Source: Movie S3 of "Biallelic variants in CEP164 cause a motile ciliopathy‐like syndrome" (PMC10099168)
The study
The authors examine a man in his 50s with non-cystic fibrosis bronchiectasis, investigated for primary ciliary dyskinesia. He carries two different stop-gain variants in CEP164 (p.R576* and p.Q1410*), one from each parent. CEP164 encodes a protein of the distal appendages of the ciliary basal body. They study his airway cells by genetics, immunofluorescence, electron microscopy and high-speed video.

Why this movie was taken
It is part of the functional testing of his motile cilia. It shows ciliated epithelial cells from his nasal brushing after air-liquid-interface (ALI) culture; other movies show the fresh brushing. Single greyscale transmitted-light view, no fluorescent marker. The printed header gives 500 fps, 1/500 s shutter, 512 x 512 pixels, and a clock from 0 to +1088 ms; about half the file's frames are repeats. Beating was assessed at 37°C. No scale bar and no healthy control in this file.

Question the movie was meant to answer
How do this patient's cilia beat after culture, in frequency, amplitude, pattern and coordination, and is there mucociliary clearance?

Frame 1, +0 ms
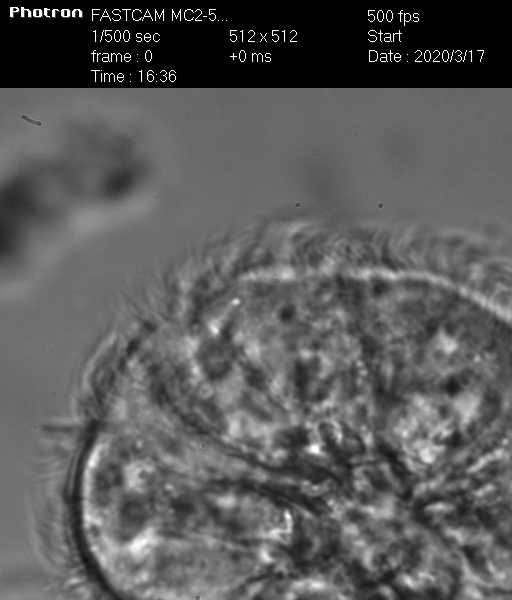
These are multiciliated airway cells regrown from the patient's nasal brushing, packed into a clump with their apical faces outward and their tapered bodies converging inward. Each cilium grows from a basal body docked at the apical membrane. CEP164, on the distal appendages, is known from other work to help that docking and the start of axoneme growth. Dynein arms then slide the microtubule doublets to bend the cilium, and in healthy epithelium neighbouring cilia beat in one plane with a small phase lag, a metachronal wave that drives mucus along.

Despite two stop-gain alleles, these cells have built cilia: a fringe covers the outer faces of several neighbouring cells. Ciliogenesis is therefore not abolished, perhaps because truncated protein keeps some function, though cilium number and length cannot be judged against normal without a control or scale bar. The cilia lean at different angles, and tufts splay apart on the shoulder of the clump, which could reflect different beat phases, uneven basal-body orientation or simply the curved surface. One still cannot show beating. The coming milliseconds will test frequency, sweep and coordination, while any drift of the defocused debris nearby would be only indirect evidence of clearance.

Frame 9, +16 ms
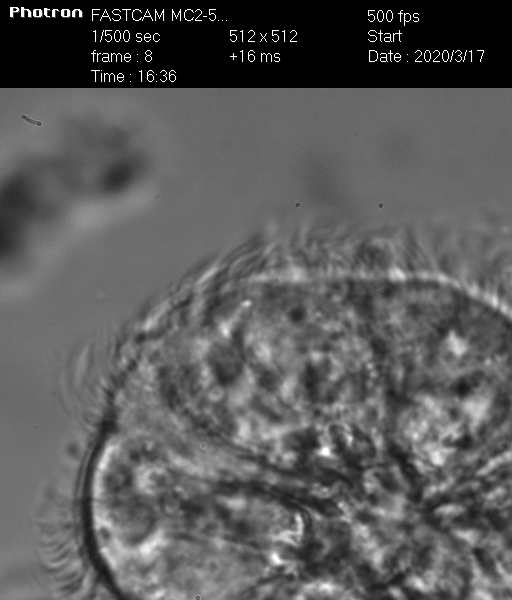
The cilia are motile: dynein-driven bending swings whole tufts through large angles within 16 ms. On the shoulder of the clump, cilia that stood out from the cells fold down along the surface, while those just below rise from a flattened position and project outward. The spiky tuft at the junction between cells also leaves its extended position. Adjacent patches are therefore in different parts of their stroke, as a metachronal wave would produce, but uncoordinated beating could look the same over so short a time. No patch has completed a recognisable cycle, so frequency is still open.

The whole clump also moves sideways, away from its left ciliated face, by about a fifth of a projected cilium length and largely without deforming. The defocused debris shifts less than half as far and in another direction, which argues against camera or stage shake and suggests the cilia's summed force is pushing the unanchored clump, so part of the apparent tip motion is the cells moving. Small specks stay fixed even over moving cells, so they are dirt on the optics and cannot report clearance.

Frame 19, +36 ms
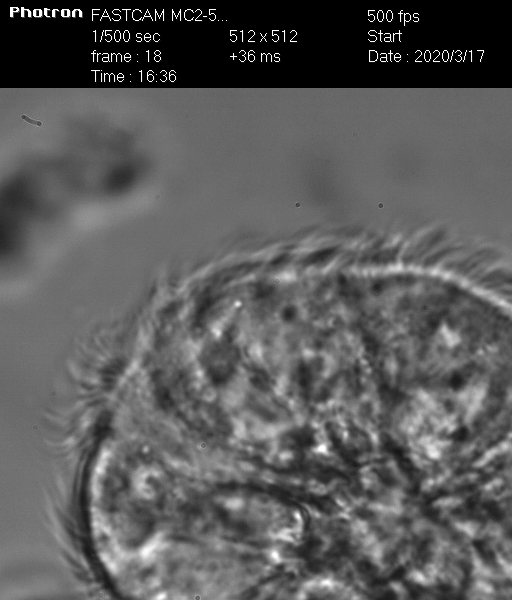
Cilia across the two upper cells are now bending together. Around +16 ms many stood upright and crossed one another over the apical face, but by +26 ms they lie as roughly parallel, slanted shafts, most leaning away from the left shoulder, and they largely hold that lean to +36 ms. So sweep is fast and then slows, and basal bodies there seem similarly oriented, giving at least local coordination. On the left face, cilia that projected outward now slope along the surface toward the shoulder, while the junction tuft has fanned out again. This phase difference could be metachronal or uneven timing; the tuft's return alone cannot give a frequency.

The upper cells have swung back toward the left, mostly after +26 ms. The lower-left cell and the basal core move only about half as far and in other directions: the lower-left cell slides away from the shoulder, and the core shifts toward the upper cells. The clump thus no longer moves as one body but shears, probably because each cell is pushed by its own cilia. That shows force on the fluid, not directed clearance.

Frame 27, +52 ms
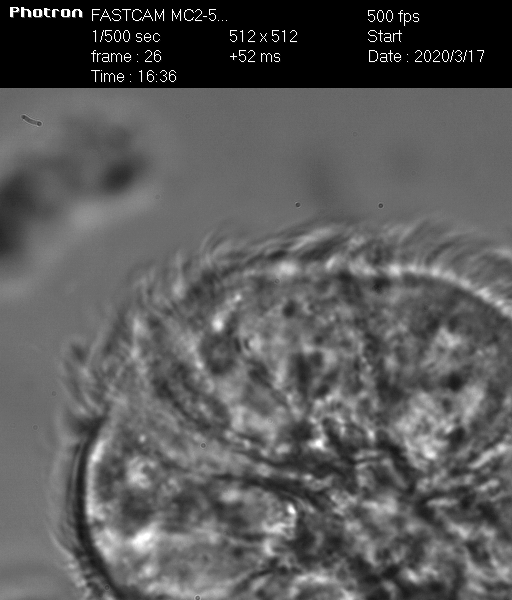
Shoulder cilia have re-erected, apparently in sequence along the clump surface. On the lower-left cell, outward-sloping cilia flatten along the face by about +44 ms; the junction tuft loses its broad fan and swings up toward the shoulder; and shoulder cilia, nearly flat at +36 ms, rise first beside the junction and then farther up, where separate tufts stand clear by +52 ms. This ordered phase lag favours metachronal coupling through the fluid over random timing, though one passage across a curved clump is weak evidence.

The shoulder cilia also stood out at 0 ms and had folded by +16 ms, but the tufts erect then were farther up the shoulder, toward the upper cells, than those erect now. They are different tufts, so the gap between these times is not a beat period, and frequency stays open.

The lower-left cell now shifts toward the shoulder by about a fifth of a projected cilium length. The nearer upper cell moves the same way by a little over half as much, and the farther one hardly at all. Neighbouring cells are thus probably rocked unequally by their own cilia. Clearance remains untested.

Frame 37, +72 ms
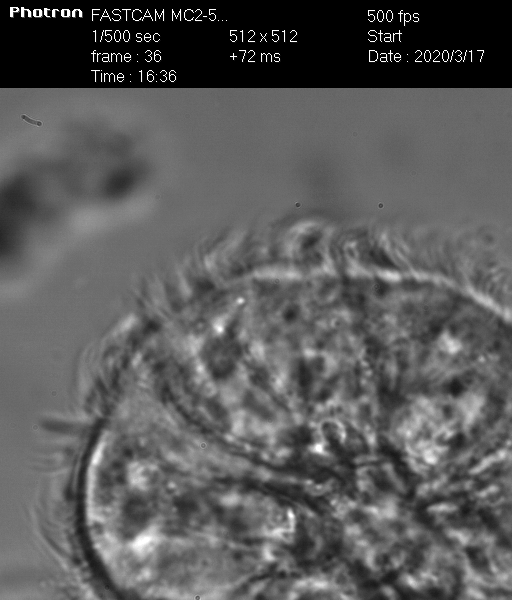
The stroke is passing along the clump, so the crowd of erect cilia has moved from the shoulder onto the upper face. At +52 ms the upper cells' cilia still lay as slanted parallel shafts; from about +62 ms those near the middle rose, and by +72 ms they form curled, upright tufts, while shoulder cilia nearest the junction have bent down along the surface. The strong curvature shows that these axonemes bend along their length rather than pivoting stiffly. The ordered spread supports metachronal coupling for this passage, although tufts that cross or splay on the upper face suggest imperfect alignment or cilia lying in depth.

The junction tuft stiffened outward from about +58 ms, followed by cilia on the lower-left face, so that patch has left its flattened phase. The tuft now stands out much as it did at 0 ms, the first near-complete cycle, which suggests a period close to 70 ms (about 14 Hz). It also fanned partway out at +36 ms, and a cilium can pass the extended position twice per cycle, so more repeats are needed. The cell bodies rock only slightly here, and clearance remains untested.

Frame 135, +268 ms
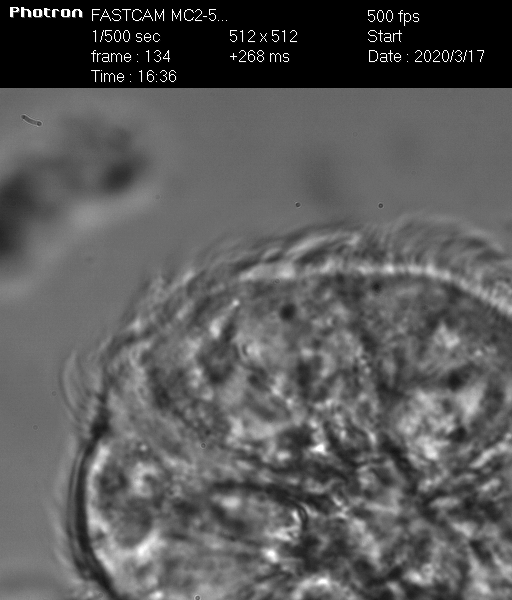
The upper cells' cilia repeat a regular stroke of about 74 ms, or 13.5 Hz: they stand erect near +140 and +216 ms, and their flattened, slanted array at about +196 ms returns by +268 ms. This lies within the normal ranges of two diagnostic centres, 10 to 14 and 11 to 20 Hz, although some primary ciliary dyskinesia samples also fall there (PMC3934921). Dynein output looks near normal here, but frequency alone excludes little.

Within each cycle, cilia rise curled, straighten, then sweep across the upper cells away from the left shoulder by about +250 ms, and stay low for a few tens of milliseconds. Curled recovery followed by a straight power stroke would explain this.

The shoulder tuft beside the junction runs faster. It stands erect near +104 ms while the upper cells' cilia lie flat, again near +164 ms, and near +226 ms when they too have just risen. It is gaining on them rather than keeping one lag, so any metachronal coupling that joins the upper cells does not lock this tuft.

The upper cells rock by up to half a projected cilium length and return without net movement. Clearance remains untested.

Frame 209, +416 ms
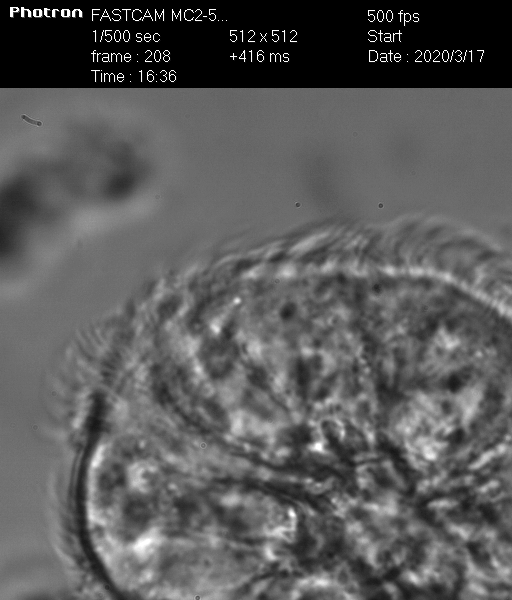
The upper cells' cilia keep the same rhythm and stroke. After 148 ms they again lie low and slanted, exactly two 74 ms beats later, while the junction tuft is further into its rise because it repeats faster, about every 68 ms. Dynein-driven bending thus holds near 14 Hz, but not at one shared frequency.

The stroke is asymmetric: curled cilia rise by about +362 ms, straighten by +372 ms, sweep away from the left shoulder by about +398 ms, then stay low while the junction restarts first. Shoulder and upper cilia stand erect almost together near +290 and +360 ms, so the junction's head start is recent and need not be a metachronal lag.

The upper cells rock in step with this cycle. They move away from the shoulder as the cilia recover and toward it during the sweep, more at the apex than at the base. This opposition suggests reaction force plus elastic recoil, and supports the sweep being the power stroke. The cells return almost to where they were, so the clump seems tethered.

The defocused debris rocks slightly to and fro without evident drift, and it is out of plane, so clearance remains untested.

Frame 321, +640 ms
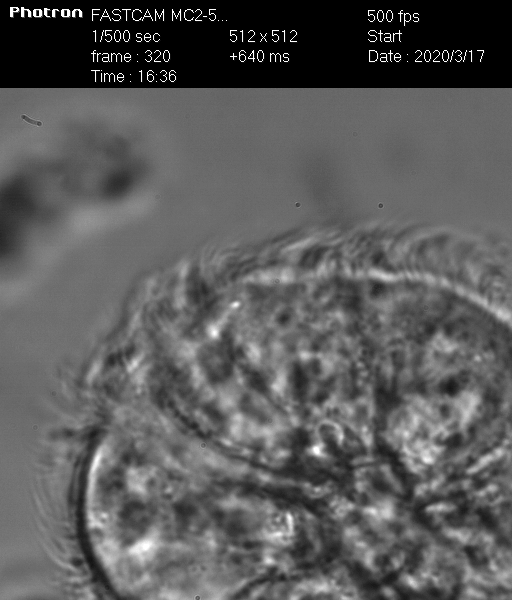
The upper cells' cilia keep their rhythm without visible fatigue. By +634 ms, three beats of 72 to 73 ms later, they have almost regained their +416 ms configuration; +640 ms likewise matches +568 ms. Dynein-driven bending thus holds near 14 Hz, and the cilia rise as erect in each beat as before. The cell bodies return less exactly: at that phase the lower-left cell lies noticeably farther from the shoulder.

Upper-cell cilia stand erect by about +586 to +596 ms, sweep down by +612 ms, and lie low while the junction restarts near +632 ms. The shoulder tuft beside the junction rises earlier, but its lead grows with each beat, from about 14 ms near +500 to almost 40 ms near +616 ms, when it stands up while the upper cilia lie flat. A fixed metachronal lag would not grow; this tuft is beating faster than its neighbours.

Organelles inside the cells change focus around +596 to +612 ms, then recover their earlier appearance. The cells therefore probably rock or deform in depth as well as sideways, so part of the stroke may be hidden and its apparent amplitude is only a projection. Clearance remains untested.

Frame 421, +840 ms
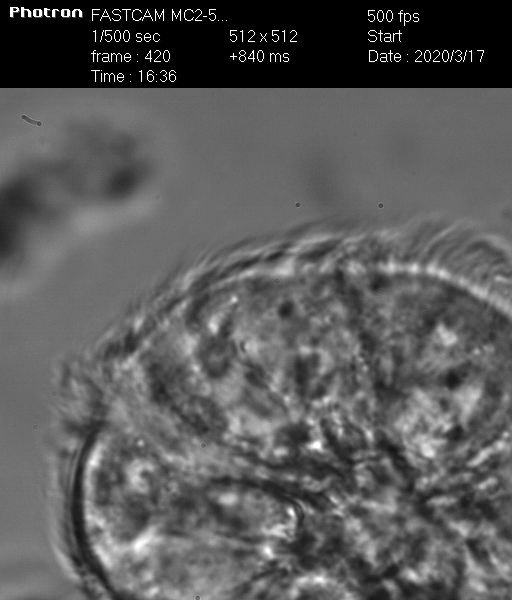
The upper cells' cilia keep the same motor rhythm. The flattened, slanted array at +768 ms is nearly restored at +840 ms, about one beat later, with a single curled rise, erection and sweep between. Upper-cell cilia stand erect by about +796 to +804 ms, and the array is mostly down by +822 ms. Bending therefore still holds near 14 Hz, with no clear loss of reach.

The shoulder tuft beside the junction has lapped them: near +800 ms it again stands erect together with the upper cilia, although it stood alone near +616 ms. From one coincidence near +290 ms to this one it has made about eight beats to their seven, close to 16 Hz, so these neighbours are not phase-locked.

The cell bodies meanwhile almost stop rocking. The upper cells' sideways swing falls to less than half of its size in the previous interval, although their cilia bend as widely. Patches beating at different rates would push against one another and partly cancel, which is a probable cause. From about +812 to +840 ms organelles in the cells look different again, as they did around +604 ms, so this is probably the same recurring movement in depth and not a new lasting tilt. Clearance remains untested.

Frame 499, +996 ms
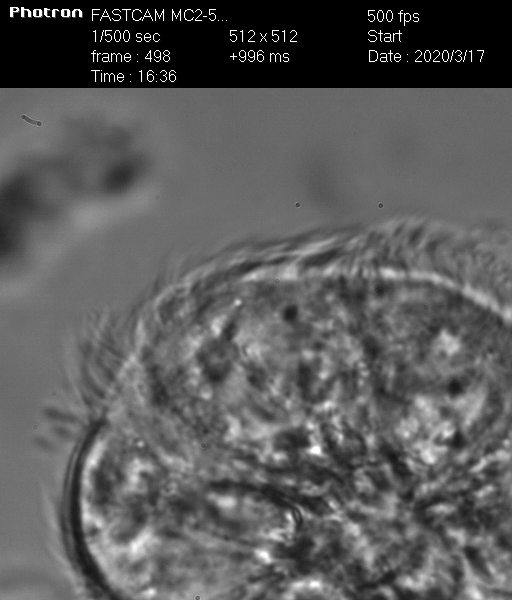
The upper cells' cilia still run the same stroke near 14 Hz after almost a second. At +996 ms they lie low and slanted while the junction tuft fans outward, much as at +924 ms, about one beat earlier. Between those times upper-cell cilia stand erect by about +946 to +960 ms, and most have swept down by +978 ms. Sustained reach suggests that the basal bodies that did dock carry working axonemes; whether fewer docked than normal cannot be told here.

Timing between patches has changed. The junction and lower shoulder cilia stand erect near +920 and +985 ms, when the upper cells' cilia lie flat, and are down when those rise near +950 ms. They are now close to half a beat apart, whereas near +290 ms they rose almost together. Order therefore persists within the upper cells but not across the junction.

The cell bodies rock strongly again from about +936 ms, while the cilia show no matching change in reach. The cell interior also swings through focus, with the same appearance at +924 to +932 and at +996 ms and another between, so the cells wobble in depth about once per beat. Clearance remains untested.

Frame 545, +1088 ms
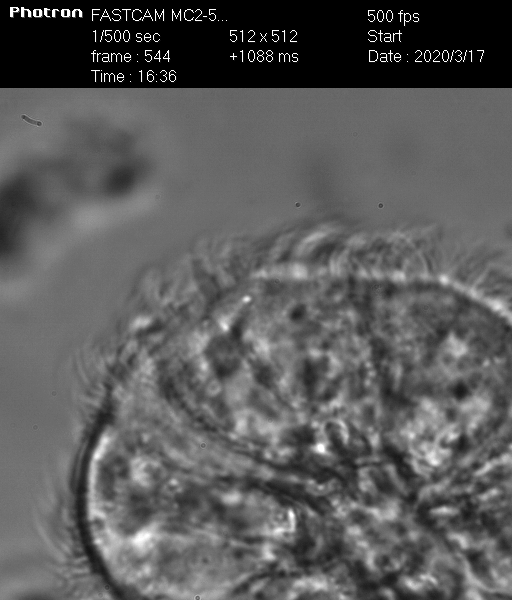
The upper cells' cilia complete another beat and start the next, ending about 15 beats at roughly 14 Hz. From the flattened state at +996 ms, cilia on the upper shoulder curl up by +1012 ms and upper-cell cilia stand by +1026 ms, then sweep low again by +1058 ms. By +1088 ms the curled rise is back, about one beat after +1012 ms. The junction and lower shoulder tufts stay out of step: they lie down while the upper cilia stand, and rise near +1050 ms as those flatten. The cell bodies again recoil away from the shoulder as the upper cilia recover.

The boundary between the upper and lower-left cells looks alike at +1026 and +1088 ms, and different when the upper cilia lie flat at +1058 ms. Together with the uneven timing of this change from cell to cell, that favours ciliary rocking in depth over focus vibration.

In this clump, dynein motility and bending thus work despite both CEP164 variants, and cilia are coordinated within the upper cells but not between neighbouring patches. Whether that, or the number, length and alignment of the cilia, differs from normal cannot be told without a control. Without in-focus tracer particles, mucociliary clearance remains unshown.

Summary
Multiciliated airway cells beat when dynein slides the axonemal doublets of cilia whose basal bodies have docked at the apex, a step CEP164 supports. Cilia already line the apical faces at +0 ms, and large bends appear by +16 ms. On the upper cells, cilia curl up, straighten, sweep away from the left shoulder and lie low, returning about every 74 ms (13.6 Hz): the flattened state at +268 ms recurs at +416 ms, and the curled rise at +1012 ms is back by +1088 ms. Along these cells the erect state passes from the shoulder side toward the apex with a repeatable lag of 5 to 15 ms, which fits metachronal coupling.

That order stops at the junction. The junction tuft repeats every 68 ms (14.6 Hz), and the shoulder tuft beside it close to every 65 ms (15 to 16 Hz). Both rise with the upper cells near +290 ms but stand half a beat apart from them near +920 ms, and the shoulder tuft fits in about two extra beats over the movie. So the lags between these patches in single beats are passing moments of a drift.

Cell bodies rock against the stroke, partly in depth. The upper cells' swing reaches half a projected cilium length near +200 ms, falls to less than a third of that around +650 to +790 ms, and grows again by +1010 ms, while ciliary reach hardly changes. The lower-left cell's rocking fades along one axis near +365 to +455 ms, when its motion along the other is largest.

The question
The movie answers it partly. Frequency is clear for this clump: 13.5 to 16 Hz depending on the patch, overlapping two diagnostic centres' normal ranges of 10 to 14 and 11 to 20 Hz, where some primary ciliary dyskinesia samples also fall (PMC3934921). Two films of his fresh brushing show slower and more scattered patches, dominated by about 5 to 11 Hz, so beating looks faster and more uniform after culture. Cilia bend through wide projected arcs in an asymmetric stroke (+362 to +398 ms), with no visible loss over about 15 beats, but normal amplitude cannot be claimed without a control or scale, and with motion in depth. Coordination is local only: the upper cells stay phase-locked, their neighbours across the junction do not. Because strips from people without the disease also include uncoordinated areas after culture (PMC3934921), this alone is not diagnostic. Clearance is not shown: the defocused debris rocks to and fro without net drift, and the specks are fixed dirt. One selected clump cannot represent the culture.

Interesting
1. Neighbouring patches beat at different rates, and the cells' rocking waxes and wanes. The drift in phase is measured; the link is probable, since patches pushing at 13.6 to 16 Hz would reinforce and then cancel. Unseen cilia on the far side or movement in depth could also do this. Longer recordings with per-cell phase maps would test it.

2. Cilia assemble and beat despite two stop-gain alleles. Q1410* lies near the protein's C-terminus, so its product may escape decay and keep some docking function, whereas R576* probably loses more. However, mouse airway cells lacking CEP164 still grow cilia, though short and sparse (PMC5747467), so the presence of cilia alone does not prove residual function. Allele-specific RNA, N-terminal antibodies and separate re-expression in CEP164-null cells would test it, alongside counts of docked basal bodies and cilium length.

3. Tufts cross and splay within an otherwise ordered sweep (+72, +1088 ms). Basal bodies may be imperfectly aligned, or surface curvature and depth may create the overlap. Uneven alignment could also weaken coupling across the junction, which is a guess. Top-view imaging, basal-foot orientation by electron microscopy and in-focus tracer beads, with matched healthy ALI cultures, would distinguish these and measure flow.

